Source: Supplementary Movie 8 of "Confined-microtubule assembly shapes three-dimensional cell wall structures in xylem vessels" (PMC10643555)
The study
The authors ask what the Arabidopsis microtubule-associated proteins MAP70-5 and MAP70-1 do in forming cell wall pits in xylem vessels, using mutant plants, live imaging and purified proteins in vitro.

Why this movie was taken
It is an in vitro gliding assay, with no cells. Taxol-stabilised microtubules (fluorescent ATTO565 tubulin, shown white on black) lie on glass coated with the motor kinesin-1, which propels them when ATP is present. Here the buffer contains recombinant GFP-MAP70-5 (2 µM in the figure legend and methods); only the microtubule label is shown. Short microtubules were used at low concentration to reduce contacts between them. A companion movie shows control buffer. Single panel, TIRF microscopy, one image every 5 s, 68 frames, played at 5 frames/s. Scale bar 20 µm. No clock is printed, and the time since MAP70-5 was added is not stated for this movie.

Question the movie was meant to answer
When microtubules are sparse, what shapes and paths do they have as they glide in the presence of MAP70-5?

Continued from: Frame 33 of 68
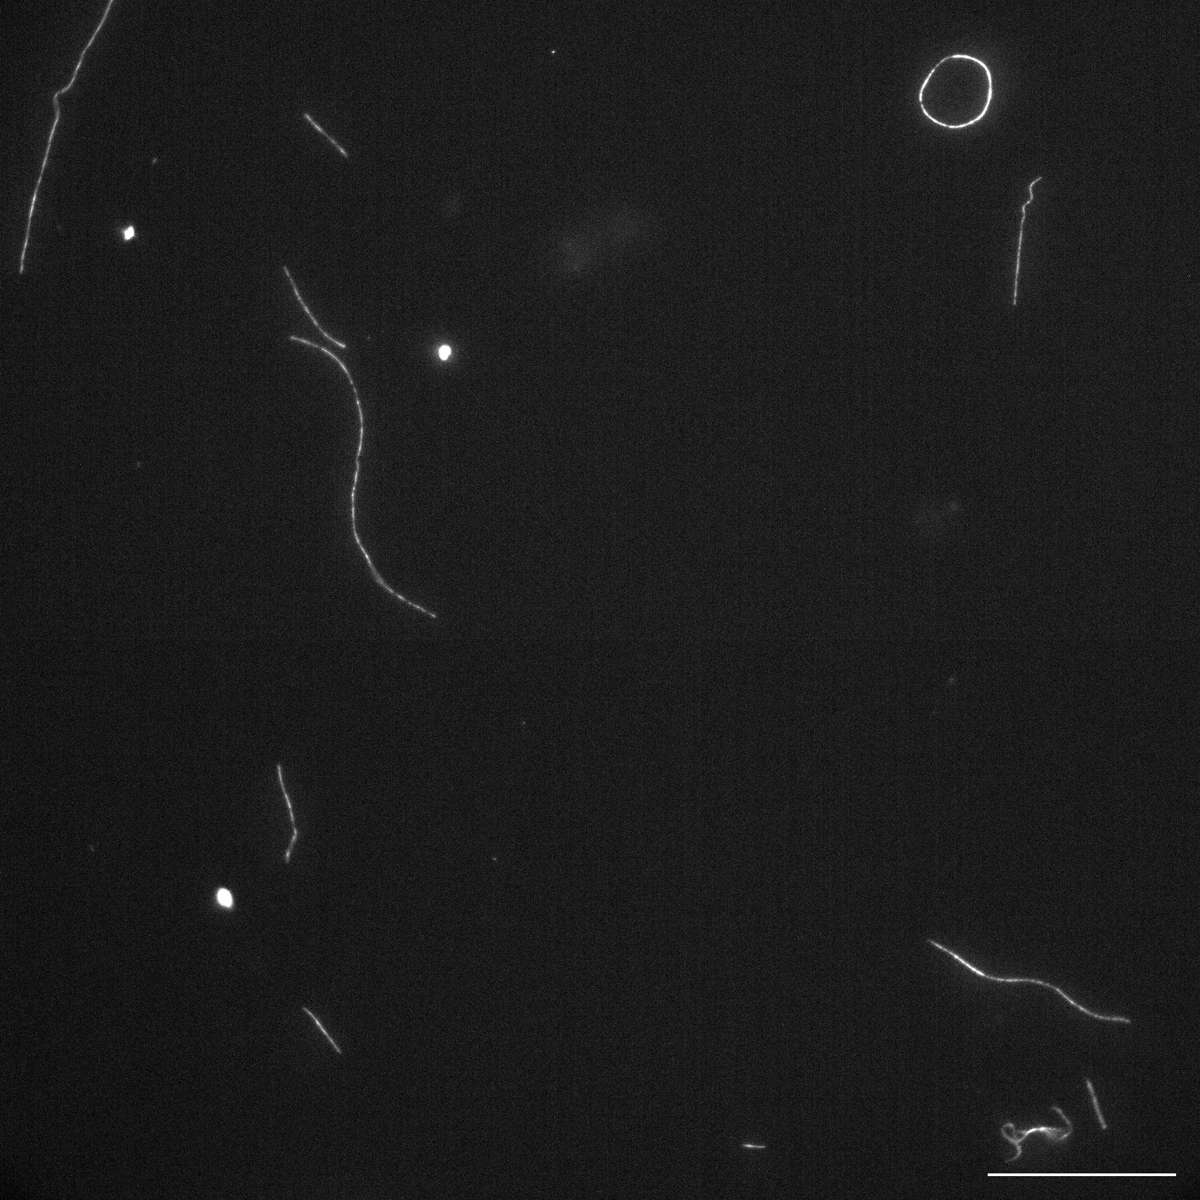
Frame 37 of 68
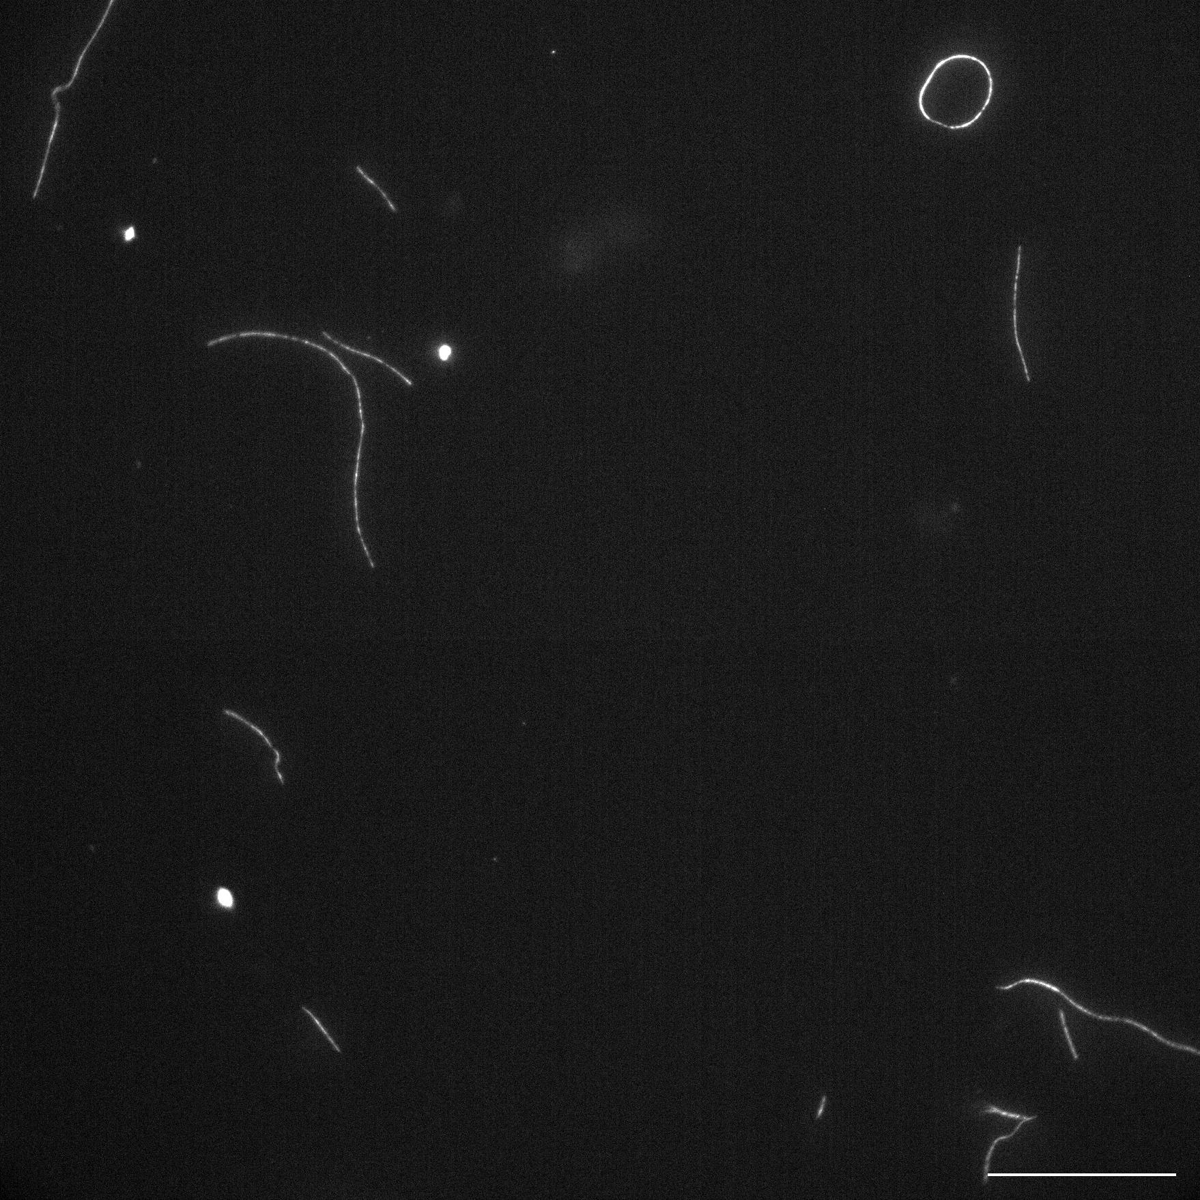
Kinesin-1 keeps pushing the free microtubules at about 0.4 µm/s, and the shortest now shows the most sustained bend so far. It turns about 75° more anticlockwise on an arc of roughly 7 µm radius, without contact, so the smooth turn it began about 60 s ago now totals at least 210°. Its bend is therefore more persistent than I allowed after its reversals. MAP70-5 may stabilise it, but this arc is wider than the ring's, and the oncoming filament beside the central one curves clockwise, so handedness remains unsettled.

Those two pass nearly antiparallel, under about 1 µm apart, and diverge. Neither bundles nor slows, though true contact is not resolved.

Stored bending is released repeatedly. The crumpled tail below the ring straightens within 10 s, while the lower-left tail straightens and then buckles again. The hooked filament's coils open abruptly into an angular, two-armed shape, probably by freeing a trapped segment, though breakage remains possible. The ring stays closed, slightly flattened on one side.

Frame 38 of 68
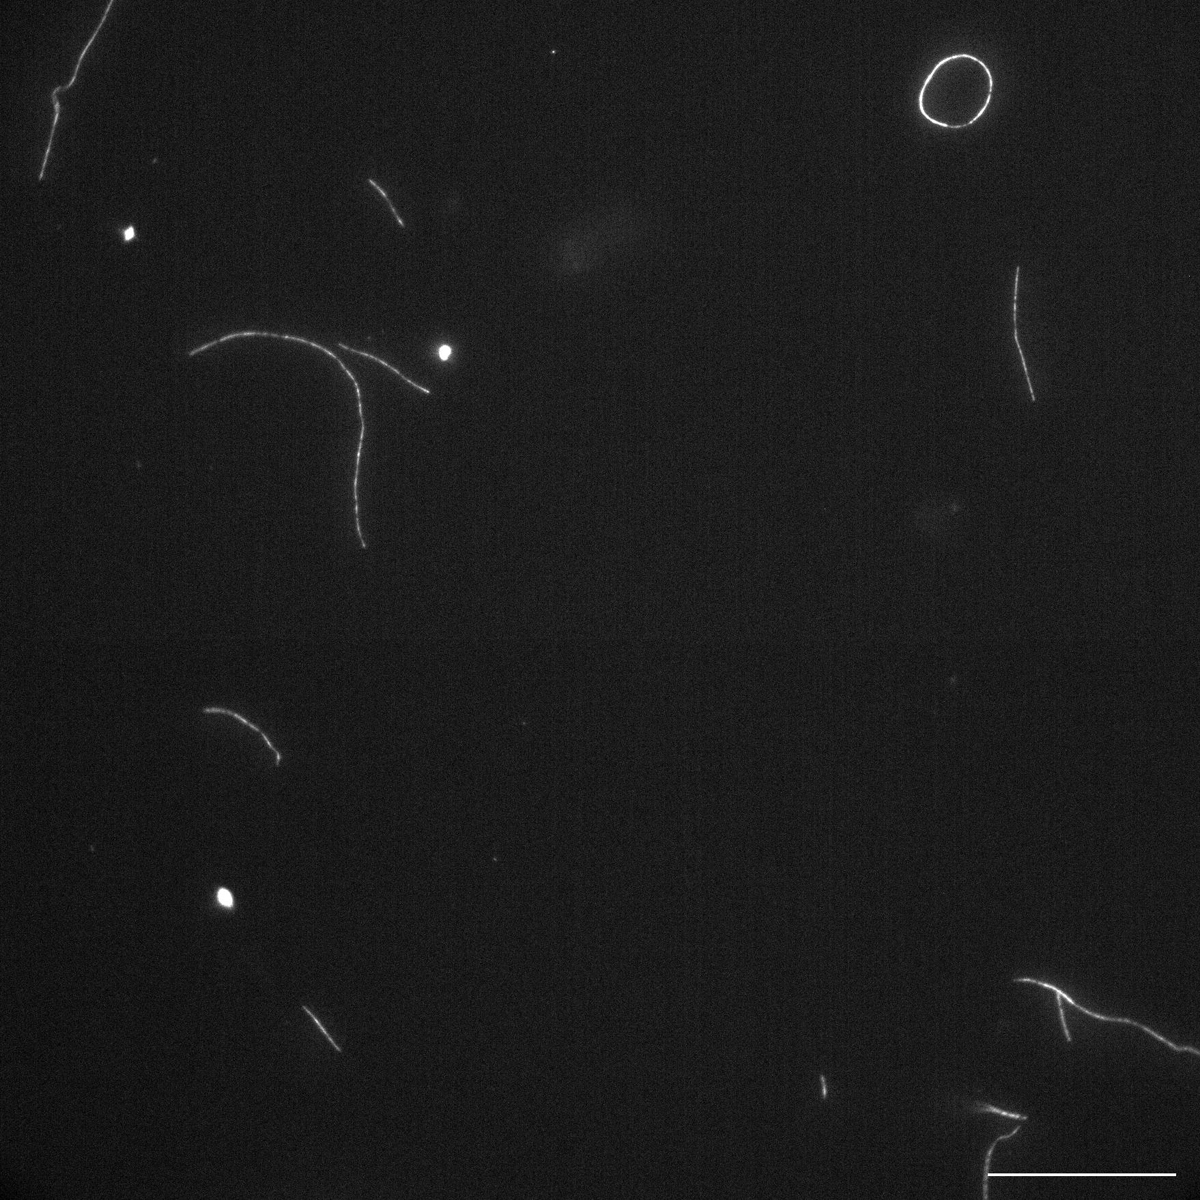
Kinesin-1 keeps gliding the free microtubules at about 0.4 µm/s and now brings two of them into apparent contact. Beside the right edge, a short microtubule advances tip first until it meets the side of the bright-rear filament at about 40°, while that filament slides past obliquely the other way. Both cover a full step of about 2 µm without being dragged. Whether the tip crosses, stalls or is steered along, as MAP70-5 crosslinking might cause, is not yet visible; the bright segment moves with its own filament, so it is not new bundling.

The shortest microtubule turns roughly another 20° anticlockwise, keeping its arc of about 6 µm radius. The central and lower-left fronts also curl anticlockwise without contact. The lower-left tail threads out through its kink, whose position on the glass holds.

The hooked filament's arms now appear separated at their corner, the lower one sliding away while the upper barely moves. This strengthens the case for breakage, although an out-of-focus link remains possible. The ring stays closed.

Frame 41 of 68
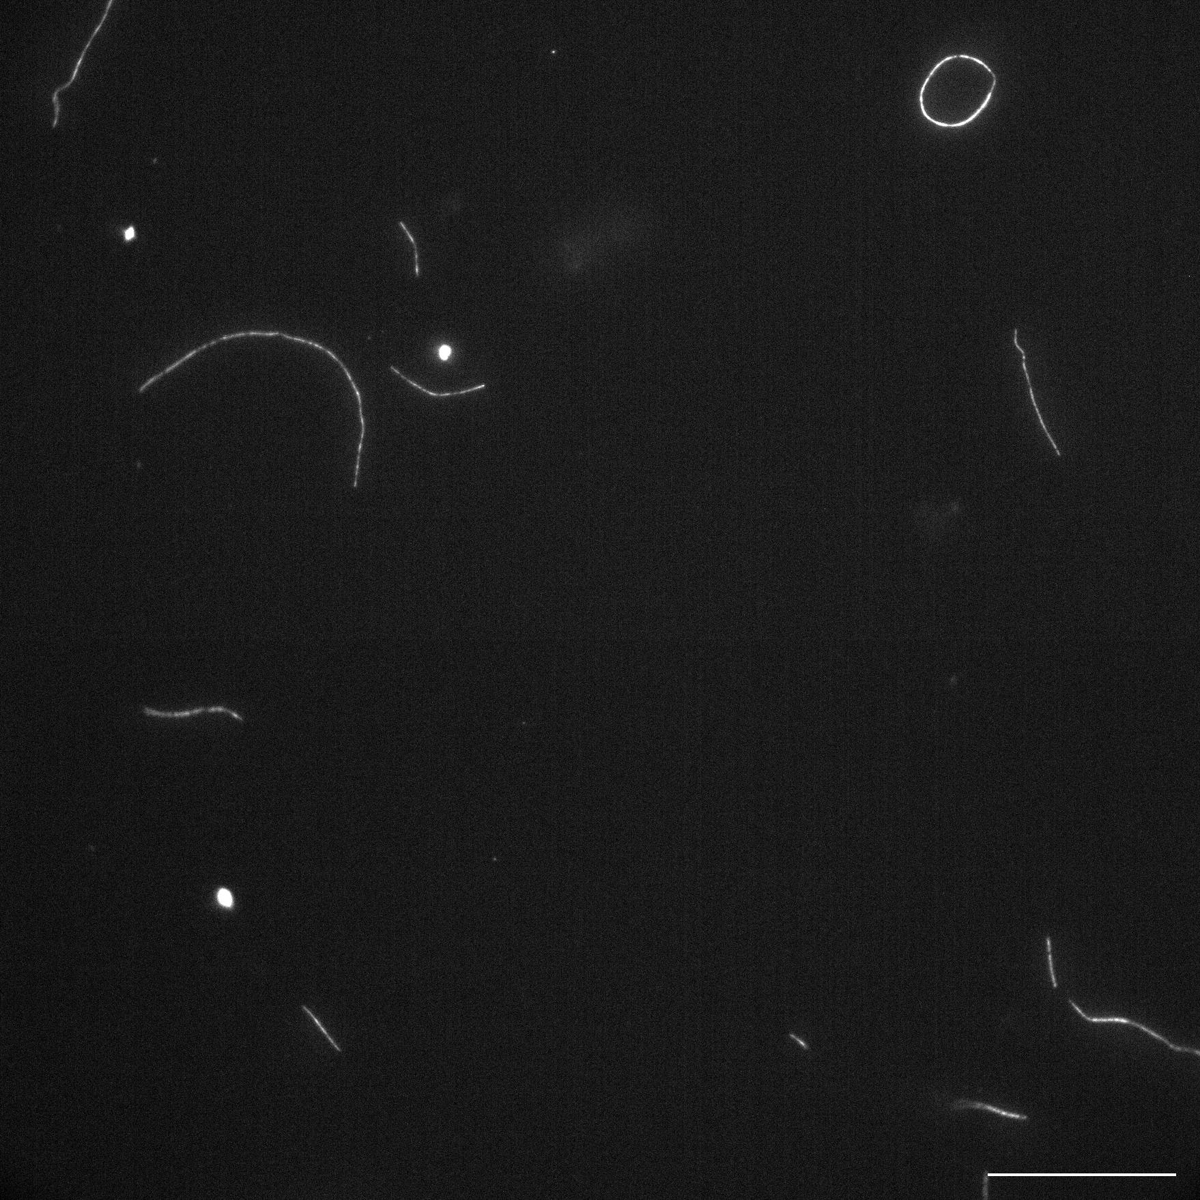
Kinesin-1 carries the short microtubule at the right edge straight across its neighbour, answering the contact question left open last time. It crosses without changing heading, both filaments keep gliding at about 0.4 µm/s, and they separate cleanly. At this contact, MAP70-5 produces neither lasting crosslinking nor steering, though transient binding cannot be excluded.

The shortest microtubule turns about 50° more anticlockwise in fairly even steps, making its uncontacted turn roughly 290° in 80 s. It has now traced about four-fifths of a circle of roughly 6.5 µm radius, which strengthens the case for persistent curvature; the path is still open and much wider than the ring. The central filament's short neighbour now turns anticlockwise after its clockwise run, while a short filament near the top bends clockwise, so turning still has no common hand.

The filament below the ring glides smoothly, then its tail buckles again. The hooked filament's lower arm slides almost out of view, leaving the upper arm behind. They are now clearly separate, which favours breakage, although two originally overlapping filaments could also part this way.

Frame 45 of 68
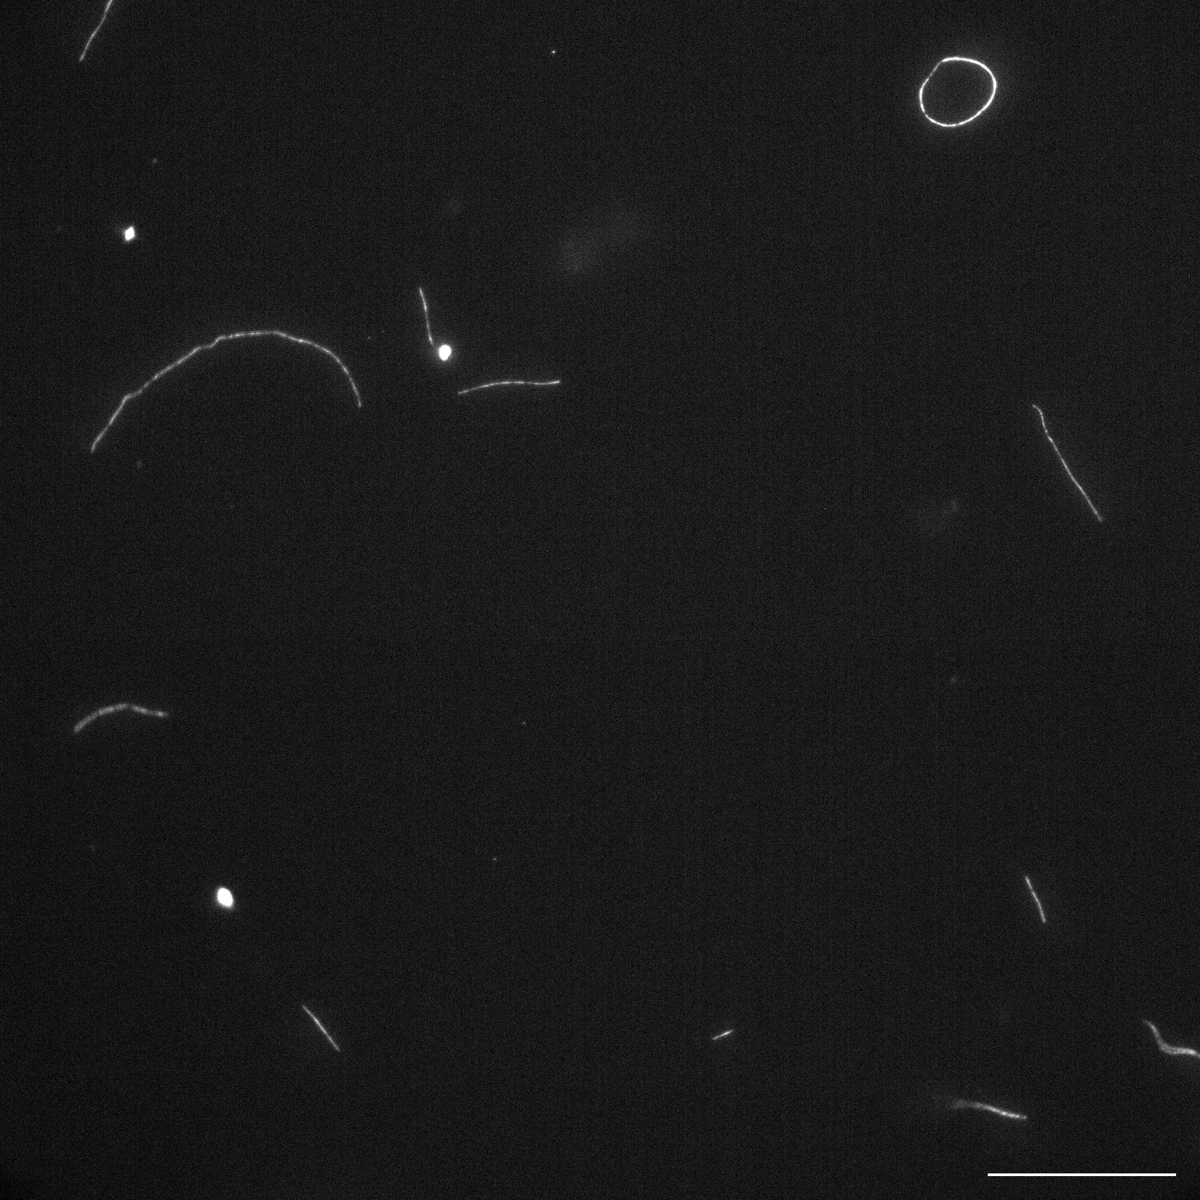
Kinesin-1 keeps the free microtubules gliding at about 0.4 µm/s, and the shortest now closes a full loop without touching anything. It turns about 60° more anticlockwise, making roughly 350° in 100 s, and its front crosses the track it laid about 100 s earlier. A filament only 2.5 µm long has thus drawn a circle about 13 µm across, so loop-shaped gliding needs neither a neighbour nor a long body. The last part loosens to about 8 µm radius, so its curvature is persistent but not fixed. MAP70-5 may favour such bending, though this needs the control. The central and lower-left fronts also turn anticlockwise, while the central filament's former neighbour bends clockwise again, so there is still no common hand.

The central filament threads through its broad arc on the glass. Two small kinks appear along it and hold their places, probably where local resistance compresses the sliding body. At the right edge, the S-shaped filament's tail buckles as it leaves and its bright rear briefly shows two strands, so that segment is probably two microtubules held side by side. The upper-left filament's tail kink opens as it leaves, consistent with elastic release.

The hooked filament's upper arm stays put with its rear blurred, suggesting few engaged motors. Near the top, a short filament's tip has just reached an aggregate without visibly slowing. The ring stays closed, with one side flattened.

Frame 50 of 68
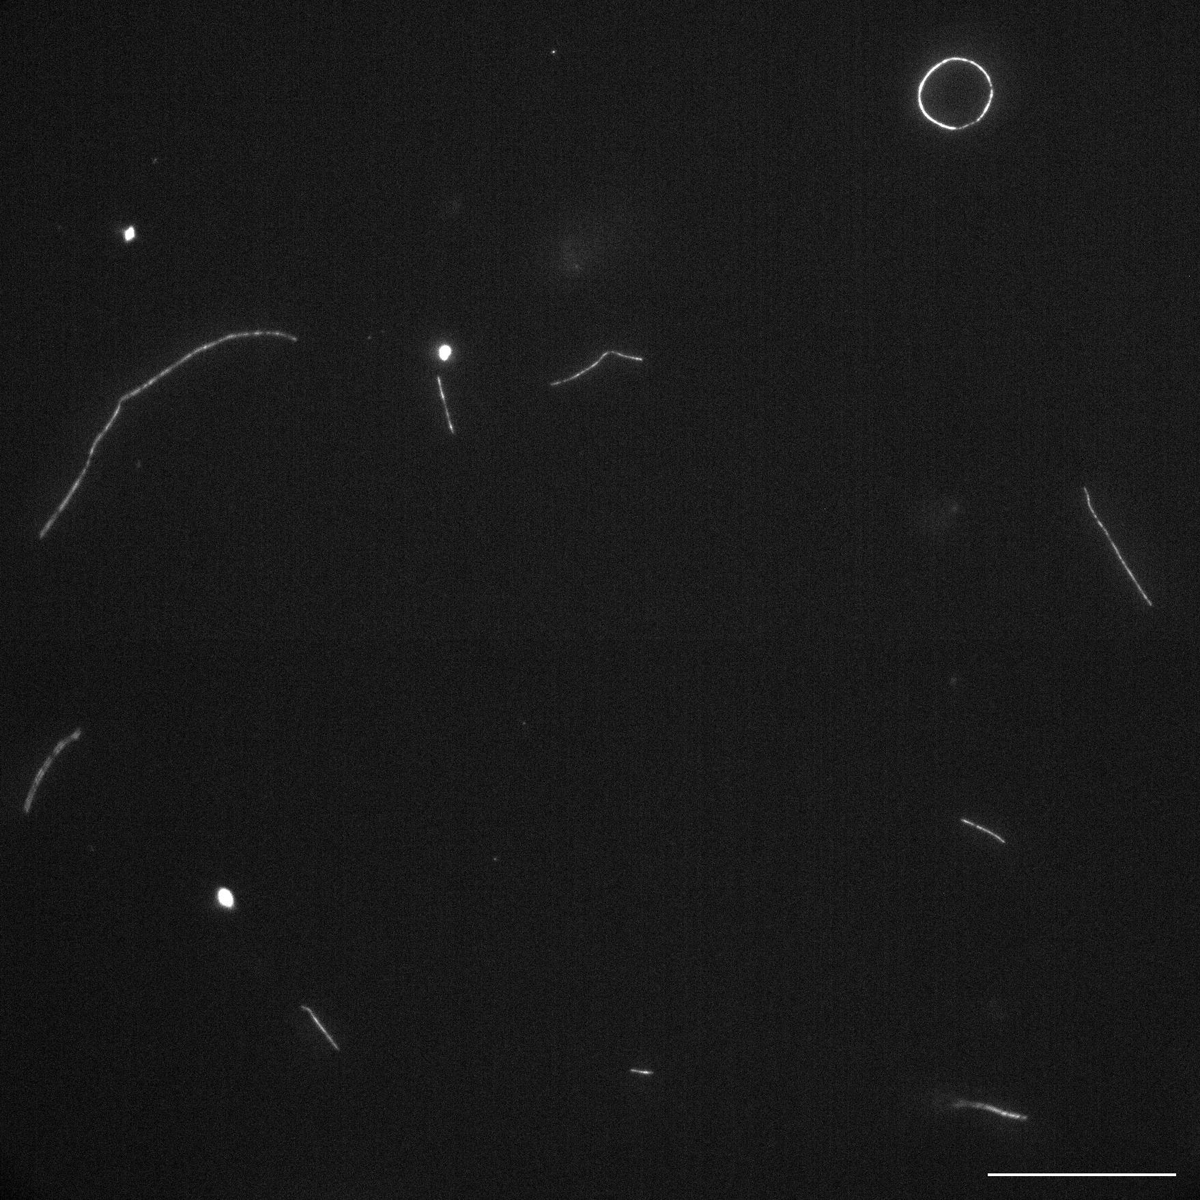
Kinesin-1 keeps the free microtubules gliding at about 0.4 µm/s, but the shortest now ends its long anticlockwise run. It turns slightly more that way, bringing the run to about 370°, then leaves its circle by swinging about 50° clockwise without contact. Its bend was therefore long-lived but not permanent, as expected if a curved filament sometimes rolls or its tip wanders. The central filament's former neighbour bends anticlockwise, then turns clockwise by about 45° at a sharp corner, while the lower-left front and a short microtubule near the right edge turn anticlockwise. MAP70-5 may promote bending, but a fixed hand still looks unlikely.

Of the central filament's two kinks, one holds its place and sharpens while the other flattens, so local resistance and elastic recovery are acting along the same body. The tail below the ring hooks over, then straightens within about 5 s.

The short filament at the aggregate slides past without capture or clear deflection. The ring remains closed, and its flattened side shifts anticlockwise, then rounds out to a near-circle about 7.3 µm across, so the circular path persists even as local distortions relax.

